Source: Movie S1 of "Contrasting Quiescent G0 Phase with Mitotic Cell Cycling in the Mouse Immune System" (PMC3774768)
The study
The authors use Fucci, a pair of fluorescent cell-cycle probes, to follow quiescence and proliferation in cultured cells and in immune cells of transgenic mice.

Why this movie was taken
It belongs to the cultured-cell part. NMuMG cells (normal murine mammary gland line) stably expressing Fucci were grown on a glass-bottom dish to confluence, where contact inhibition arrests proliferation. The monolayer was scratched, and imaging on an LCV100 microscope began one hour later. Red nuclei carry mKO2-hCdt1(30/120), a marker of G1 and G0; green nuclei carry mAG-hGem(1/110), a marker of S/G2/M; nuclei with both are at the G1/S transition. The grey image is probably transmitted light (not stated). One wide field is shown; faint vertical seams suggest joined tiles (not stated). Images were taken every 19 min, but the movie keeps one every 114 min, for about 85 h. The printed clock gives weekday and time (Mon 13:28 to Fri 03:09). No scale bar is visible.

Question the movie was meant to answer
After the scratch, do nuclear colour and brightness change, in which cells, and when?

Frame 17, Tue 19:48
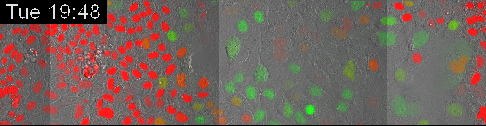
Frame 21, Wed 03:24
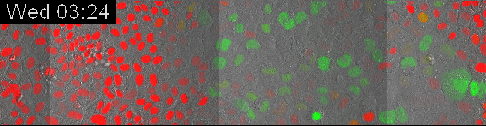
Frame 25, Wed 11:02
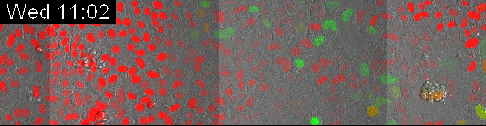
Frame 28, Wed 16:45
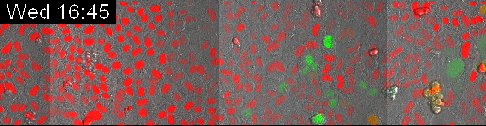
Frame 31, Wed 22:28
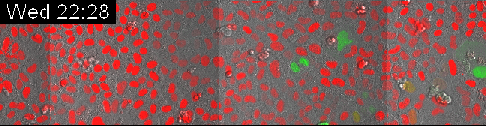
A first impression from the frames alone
A giant-cell lineage seems to cycle three times at roughly regular intervals while its neighbours are arrested. Frames: a giant cell loses mAG-hGem at about Wed 05:19. A broad, faint mKO2-hCdt1 patch follows, mAG-hGem returns by 11:02 to 16:45, disperses at 18:39 and is gone at 20:33. Two broad nuclei become mixed at 22:28, then mAG-hGem only, and lose it by Thu 08:00. Pale nuclei nearby are mixed again by 11:50. The exits are about 14 to 15 h and 11 to 12 h apart, with only a few hours of pale mKO2-hCdt1 each time. Knowledge: APC/C destroys Geminin at each mitotic exit. Inference: this may be a self-renewing endomitotic or slippage cycle with a very short G1, running while most cells return to G1/G0. The notes describe each exit but not the repeated rhythm.

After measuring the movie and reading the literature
Giant cell's three-cycle rhythm cannot be traced
Three rounds of a cell-division marker come and go in one corner of a healing cell sheet, but neither of the two links needed to assign them to one giant-cell lineage could be proven, and an ordinary cell in the same paper shows a similarly short pause between rounds.

What cannot be tested comes first: this file keeps one frame per 114 min and has no DNA or membrane label, so neither lineage nor failed division can be proven. All three losses of mAG-hGem are visible; neither of the two links between them is demonstrated.

A giant bilobed red nucleus turns orange, then green with green cytoplasm, and loses mAG between frames 21 and 22. A broad green patch appears nearby at 25, is a large nucleus at 28, disperses at 29 and is gone at 30. Two pale mixed nuclei at 31 are green at 32-34 and gone at 36. The losses are about 13 h apart, uncertain by two hours; two intervals are not a rhythm.

The striking multilobed pale-red group after the first loss is not the giant's. Its precursor is visible at frame 21 while the giant is still green, following a different cell that rounded at 20. The giant's possible G1 is a faint patch at 23-24. Joining it to the green patch at 25 needs a 16 px step, seen in 10% of 181 steps of large green objects, and no yellow stage, seen in 9 of 125 faint green objects. A small pale nucleus lies nearer. Yet the large pale patch has no other visible successor, so the join remains possible. The second join is plausible. Orange nuclei after the third loss were orange before it, and most new pale nuclei lie at least as close to a bright green pair beside them.

Slippage is poorly supported. At frame 35 one late cell is diffuse and the other compact, which suggests two cells, though this is one frame and the edge measure also scores the interphase giant low. Nuclear area does not rise by round. For the diffuse cell no pale daughter was detected and granular material lies there, so death is not excluded; the detector found 6 of 9 test nuclei, so absences are weak. Neighbours are not arrested early: other green objects number 36 at frame 21, 11 at 28 and 1 at 34-35. Why a few cells here cycle late is untested.

The source text does not mention giant cells, but Fig. 1i shows one ordinary cell losing mAG twice about 9 h apart with about 4 h of pale red. The two other movies are lymph node. Repeated Fucci cycles in giant cells are published (also 18), and drug-induced NMuMG endoreplication too. The 19 min originals could settle the joins.

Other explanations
R1 (about 30%): one lineage cycles three times, dividing into two large daughters after the second loss. FOR: pale patches near the giant's last place; two similar nuclei at frame 31 on the second site; roughly equal spacing. AGAINST: the unusual step without yellow, faint signals, a nearer alternative. It would be ordinary cycling.

R2 (about 7%): self-renewing endomitosis or slippage. FOR: the episode 3 nuclei lie side by side at frame 33, as in a binucleate cell. AGAINST: probable asynchrony at 35 (one frame); nuclear area does not grow by round (282 px at 19, 195 at 28, 235 for the pair at 33). Not testable here: DNA content, membranes.

R3 (about 2%): display or splice artefact. AGAINST: smooth frame differences, other cells change independently.

R4, for the third loss only (not exclusive): the diffuse cell at frame 35 dies. FOR: granular area at its place, no pale daughter detected at 36. AGAINST: granular debris was already beside it at 34-35.

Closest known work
PMC9957731 (opened, a check, passages): nearest. FUCCI (mKO2, mAG) in giant cancer cells over about 148 h, with repeated G1/S/G2/M rounds of multipolar endomitosis. Same: repeated Fucci rhythm in giant cells. Differs: tumour organoids; lineage and nuclear number followed.

PMC5177773 (opened, a check, passages): paclitaxel-induced giant ovarian cancer cells, endocycle or endomitosis by FUCCI. Differs: drug, cell type, proof.

PMC3277280 (opened, a check, passages): same laboratory, NMuMG/Fucci2 with etoposide; green to red without mitosis, or nuclear mis-segregation; most make one endoreplication round in 96 h. Same line; differs in drug and one round.

PMC3774768 (source, opened): ordinary cell with two mAG losses.

Left as new: only an undrugged setting with late cycling in a refilled sheet, which this movie cannot demonstrate.

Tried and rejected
The a check detector missed visible pale nuclei, so its statement that no alternative source exists is withdrawn and its density figures are approximate. The a check detector recovered 6 of 9 visible test nuclei; it missed (470,66) at 23, (445,68) at 31 and (478,85) at 36, so its absences are weak evidence.
Red-nucleus motion (median 4.3, 90th percentile 14.7 px) was replaced as the reference for the 16 px step by large green objects (median 6.4, 90th percentile 15.3, n = 181), which weakens that objection.
Multilobed red group as the giant's product: rejected. Orange nuclei as a fourth round: rejected. Local sparseness as the whole cause of late cycling: not established. Splice or display artefact: not supported.

